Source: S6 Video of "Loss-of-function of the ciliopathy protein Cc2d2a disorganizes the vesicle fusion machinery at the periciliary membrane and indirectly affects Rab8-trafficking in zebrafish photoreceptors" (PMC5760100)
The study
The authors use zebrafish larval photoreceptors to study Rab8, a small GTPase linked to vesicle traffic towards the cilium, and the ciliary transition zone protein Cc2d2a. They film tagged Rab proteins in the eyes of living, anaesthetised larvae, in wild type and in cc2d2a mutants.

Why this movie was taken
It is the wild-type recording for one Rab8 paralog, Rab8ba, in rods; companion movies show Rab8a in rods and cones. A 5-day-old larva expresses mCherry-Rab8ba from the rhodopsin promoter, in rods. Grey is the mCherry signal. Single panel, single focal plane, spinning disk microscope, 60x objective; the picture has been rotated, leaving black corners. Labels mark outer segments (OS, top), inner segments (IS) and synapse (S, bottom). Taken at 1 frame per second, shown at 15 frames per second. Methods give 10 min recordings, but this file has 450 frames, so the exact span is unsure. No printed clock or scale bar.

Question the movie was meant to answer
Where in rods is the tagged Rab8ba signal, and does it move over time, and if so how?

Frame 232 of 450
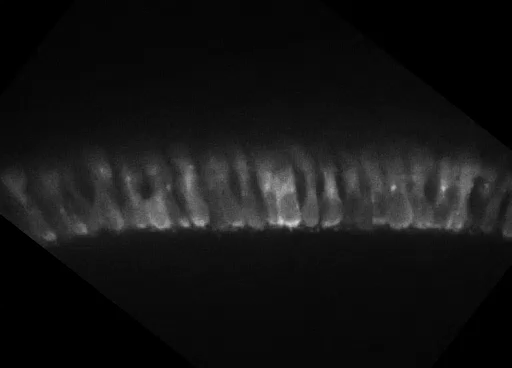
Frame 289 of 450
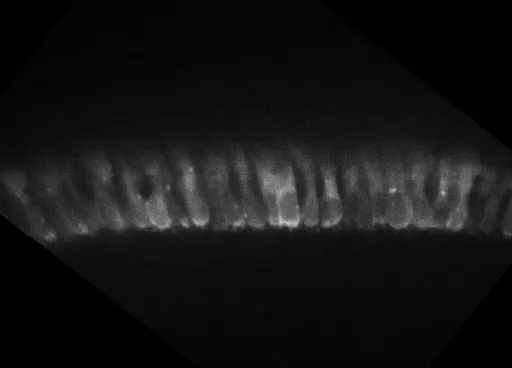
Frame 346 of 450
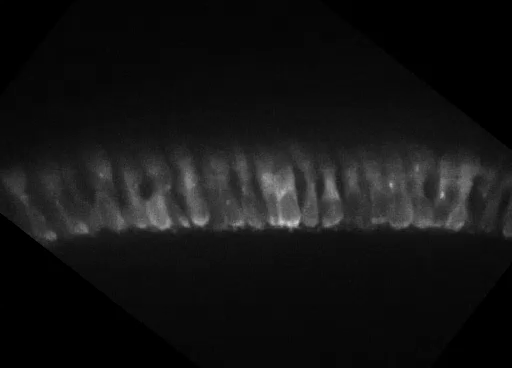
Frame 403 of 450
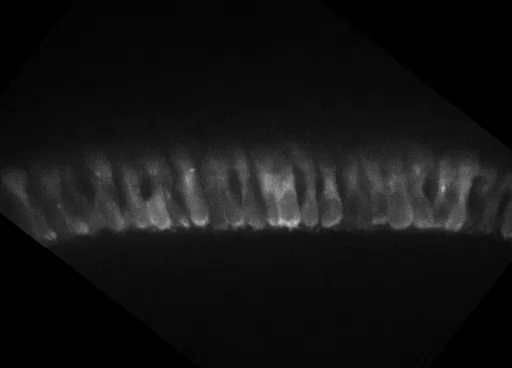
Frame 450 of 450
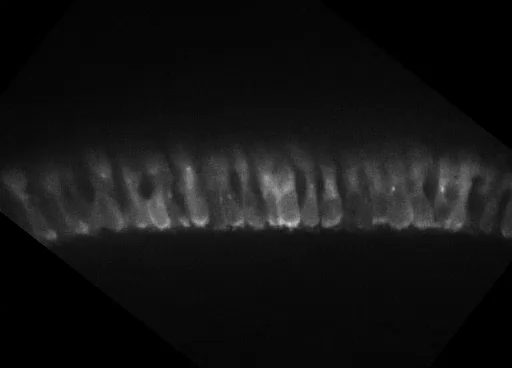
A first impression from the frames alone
A Rab8ba speck visits the synaptic terminal, pauses and leaves again toward the inner segment. Seen: the speck lies just above the terminal at 283-289. The notes track it into the terminal by about 312, with a pause of about 15 s, then a climb past the nucleus by 337. The terminal holds the steady Rab8ba pool, yet this speck does not visibly stay there. Inference: it may be a recycling or sampling compartment that serves both ends of the cell rather than a one-way carrier to the cilium or synapse. Speck identity is uncertain while it overlaps the bright terminal.

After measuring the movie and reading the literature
Rab8ba speck touches the rod synapse, then leaves
In a living fish rod cell, one bright speck carrying the trafficking protein Rab8ba travels down to the synaptic end, stays there for roughly 10-20 frames (about as many seconds) and then runs back up, as the authors' general description of these specks would allow.

Three tests that the wider claim needs cannot be run here: depth-resolved tracking to prove one object, a cargo or endosome marker, and a motor perturbation. A fourth, an automatic count of visits, returned no complete visit in four movies, but it also broke on the cases visible by eye, so it neither supports nor refutes.

Rods send membrane to two opposite ends: the cilium above and the synapse below. The first reader saw a Rab8ba speck enter the synaptic terminal, pause and climb out. That is what the pixels show. The retina is stable and no frames repeat. The speck is visible by eye almost frame by frame. It sinks from y=210 at frame 281 to y=222 at 311-320, in the bright terminal band, then rises to y=216 at 329 and y=189 at 337. Contrast on this path is 20.8, against at most 1.16 for the same positions at other times. In the dwell frames checked it is three to four times stronger than any other changing spot and moves by a pixel or less per frame, so a swap of identity in this plane is unlikely.

How general is it? In this movie 2 of 2 specks seen to enter the terminal band were seen to leave; a third stopped just above and climbed. Of five other movies only the Rab8a rods of S4 gave a case, with a faint departure, and S4 also has a signal that reached the rim and was not seen to leave. So the claim is about a few specks in one larva.

Does it leave anything behind? The pause site returns from 116 to 89, near its earlier 88. The whole terminal is 2.7% brighter afterwards, but 2 of 6 other terminals rose as much. Deposits of a few percent are invisible here, and brightness at matched height is mixed.

Nothing marks the pause as a special synaptic step. The same speck swings up and down before and after, and 42 of 73 mobile mid-cell tracks also pause. Ordinary two-way shuffling suffices; opposing motors alone can produce runs, pauses and reversals, and other vesicles circulate through nerve terminals. That motors act here is inference.

The paper already says puncta span basal body to synapse, and an earlier abstract names the synapse as a destination. Figs 6 and 7 measure basal-body approach, not synaptic visits. What is left is one dwell and return, a small detail of known shuffling.

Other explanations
1) The arriving speck fuses or leaves the plane and another leaves (about 6%). Needs volumetric tracking or photoconversion, which cannot be run here. Against: unbroken, 1 px steps or less in the dwell, dominant peak. 2) Recycling or sampling compartment serving both cell ends (about 12%). Needs markers and dwell counts; untested. Against: pauses are common in mid-cell. For: 2 of 2 band entries left. 3) Partial unloading: raw excess fell from 735 to about 240 on departure and terminal pool ratios rose 2.7-5%, which favours it; but matched-height contrast is mixed (208-215: 18.5 before, 17.9 later; 202-208: 14.9 before, 11.2 later; 184-190: 13.6 before, 19.9 later) and other terminals rose as much. Neither shown nor excluded. 4) Drift, focus, labels or compression (under 1%): checks. 5) Overexpression-induced structure: S9 Fig shows extra vesiculo-tubular structures in the inner segment region of some Rab8a transgenic rods; not excluded.

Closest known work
Nearest: PMC5760100 (opened): same movie; says puncta span basal body to synapse. Left as new: a single speck's arrival, pause and departure, with a dwell time, in 2 of 2 band entries. PMC3555742 (opened, abstract, overlapping authors): live Rab8 puncta in zebrafish photoreceptors move to 'the outer segment and the synapse'; no return described. PMC12772503 (opened, passages): dense core vesicles circulate in axons and reverse at distal termini; other cell and cargo. PMC10662051 (opened, passages): opposing motors on one vesicle give runs, pauses and reversals in vitro. PMC3879297 (opened, passages): endolysosomal trafficking in zebrafish cones; no Rab8 tracking in the passages read. PMC4987053 (search abstract only): Rab8a and Rab11a dispensable for rhodopsin transport in mouse.

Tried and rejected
Drift and repeated frames: none that matter. First wide-box tracker jumped to a neighbour and was discarded; the narrow-box track is unreliable near 243-247, faint at 357-380 and wrong after 429. Automatic linker: 0 full visits in S6, S4, S8 and S2, but it breaks on cases visible by eye. Pool deposit: an apparent 3-5% rise did not survive the comparison with other terminals and placebo times. My earlier wording 'leaves largely intact' and 'no lasting rise of the pool' is withdrawn as untested at this precision.

